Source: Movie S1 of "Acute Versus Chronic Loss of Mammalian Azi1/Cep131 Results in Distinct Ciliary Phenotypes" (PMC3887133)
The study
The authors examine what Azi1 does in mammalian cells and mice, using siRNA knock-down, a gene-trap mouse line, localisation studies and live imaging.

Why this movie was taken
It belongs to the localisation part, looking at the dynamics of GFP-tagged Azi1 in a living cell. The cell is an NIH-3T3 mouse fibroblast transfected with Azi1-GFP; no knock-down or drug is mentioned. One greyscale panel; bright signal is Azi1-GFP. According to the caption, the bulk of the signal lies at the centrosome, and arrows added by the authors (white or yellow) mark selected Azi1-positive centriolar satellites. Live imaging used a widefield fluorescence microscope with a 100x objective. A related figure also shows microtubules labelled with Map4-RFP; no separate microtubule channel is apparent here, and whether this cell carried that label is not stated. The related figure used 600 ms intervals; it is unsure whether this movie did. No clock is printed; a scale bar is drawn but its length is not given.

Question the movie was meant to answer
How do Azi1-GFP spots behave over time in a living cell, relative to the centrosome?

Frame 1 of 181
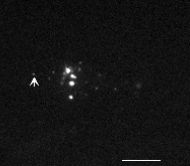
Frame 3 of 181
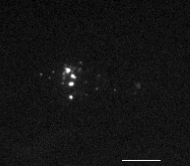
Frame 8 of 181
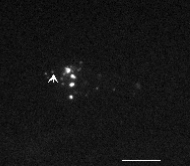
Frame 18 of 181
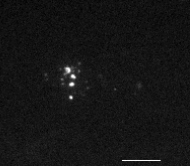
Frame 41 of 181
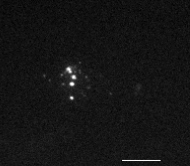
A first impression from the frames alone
Two classes of large Azi1 store: two that keep deforming and two that stay compact. Seen: the satellite-ringed store goes from crescent to oval to crescent and then branches, and its neighbour goes from lobed to kidney-shaped, three-cornered, a two-lobed bar and finally a small arch. Meanwhile the brightest body and the end body remain single compact spots, apart from oval tilting and a brief bulge in the brightest body. Known: centrioles are rigid and small, while satellites cluster and rearrange. Inference: the compact bodies may be centrioles or dense aggregates, and the deforming ones loosely linked satellite clusters. This would move the likely centrosome away from the satellite-ringed store that I first favoured.

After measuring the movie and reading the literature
Some large Azi1 clusters reshape, another barely does
In the one cell filmed, one large cluster of the tagged protein Azi1 clearly kept changing shape while a similarly bright neighbour changed much less, a third changed somewhat, a fourth was too small to judge, and nothing in the movie shows which one is the centrosome.

What cannot be tested comes first: this movie has no centriole or PCM1 marker, one focal plane and one cell, so the identity of the bodies and the repeatability of the finding stay open.

Four large Azi1-GFP bodies lie in a column among small moving satellites. The first reader proposed two classes: A and B deform, C and D stay compact and may be centrioles.

One comparison is firm. B reshapes about 2.5 times as much as C over 60 frames (0.112 v 0.045; 24 of 24 overlapping pairs, 12 of 14 consecutive windows). B passes from a lobed to a three-cornered to a two-lobed form. C is clipped throughout, but clipping B equally leaves its deformation, and a model of B shrunk to C's size and flux still deforms more than C does in 24 of 24 pairs.

The rest of the two-class claim is weaker. A exceeds C in 22 of 24 pairs but in only 9 of 14 consecutive windows, and depth change could contribute. D is undecided: a matched shrink test gives 0.073 or 0.050 against D's 0.042, and correction for the model's overstatement closes most or all of the gap. C itself is not fixed: it travels about 3 px alone and bulges around frames 121-128, and its largest change is in B's range. So the fair statement is one clear deformer, one probable, one body that deforms less, and one undecided.

Nor does the movie locate the centrosome. Satellite density points to A or B depending on radius, and median distance to B or C, which corrects my earlier reading that satellites crowd A. The paper's microtubule panel does not appear to show this cell.

The most ordinary explanation is expression. The paper's fixed Azi1-GFP cells contain both round compact bodies and irregular clusters touching cilia, and a round one with no cilium at it (Fig 1C, E), and several large bodies with Pcm1 cores (Fig S1G). Compactness therefore does not identify a centriole. Against this, Fig 5 cells show mostly small puncta. Later work states that ectopic CEP131 tends to form large aggregates and that its granules fuse and dissociate (PMC4674683). The link to these four bodies, and the reason B and C differ, is inference.

The source passages read describe satellite traffic, not shape. What is left as new is a measured difference between two neighbouring stores in one cell. Centrin and PCM1 co-labelling with unclipped z-stacks, or bleaching B and C, would settle it.

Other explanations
The first three concern where the centrosome is and can coexist with the best explanation.
1. C holds the centriole pair. For: much less deformation than B; a two-point fit gives 1.6-2.0 px separation, about 0.45 um if the bar is 10 um, but with up to 8 clipped pixels masked. Against: no marker; C travels alone and bulges; a dense aggregate would look the same; satellite density within 10 px is no higher at C (3.2) than at A (5.4) or B (3.3 per 1000 px2). About 15%.
2. The centrosome is in or between A and B. Satellite tests disagree: density within 8-10 px favours A, within 12 px B (6.2 v 5.3), median distance favours B (17.4 px) and C (18.2) over A (21.7). About 40%.
3. D is a centriole. Small enough, but only 1 satellite detection within 12 px. About 5%. Otherwise undecided, about 40%.
4. Clipping or size alone makes the difference: rejected for B v C; not excluded for D.
5. Depth or focus change: not testable in one plane. About 20% as main cause for A, which fades and blurs late; about 5% for B.

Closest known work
Nearest, PMC4674683 (opened, passages): GFP-CEP131 granules fuse, dissociate and move stepwise; ectopic CEP131 tends to form large insoluble aggregates (their unpublished observations). Same protein and kind of dynamics. Left as new: a measured difference in reshaping between two large stores in one cell.
PMC6070812 (opened, passages): live GFP-CEP131, satellites mobile, forming and dissolving; no large-store shapes seen.
PMC5219025 (opened, passages): review; PCM1 coiled-coil fragments form large aggregates.
PMC3923683 (opened, passages): AZI1 at core centriolar areas remains without PCM1; no live shape data seen.
PMC9033585 (opened, passages): aggresomes and satellites; nothing matching.
PMC3887133 (source): Figs 1 and S1G are static equivalents.

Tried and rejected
- Clipping as cause of B v C: rejected.
- Size as cause of B v C: rejected with size- and flux-matched shrink.
- My first statement that D is simply unresolved: not size-matched; now undecided. One run of the matched test returned nothing.
- My first statement that satellites crowd A (253 of 578 nearest): biased by A's outer position; density and distance tests disagree.
- Fig 2G as a microtubule map of this cell: no match by eye.
- Dimming as a class marker: D loses as much as A.
- Scale check: arrowed satellite x=33 to 46 px in frames 1-4; with a 10 um bar (38 px) and 0.6 s steps about 1.9 um/s, near the paper's 1.8. Both settings are inferred.

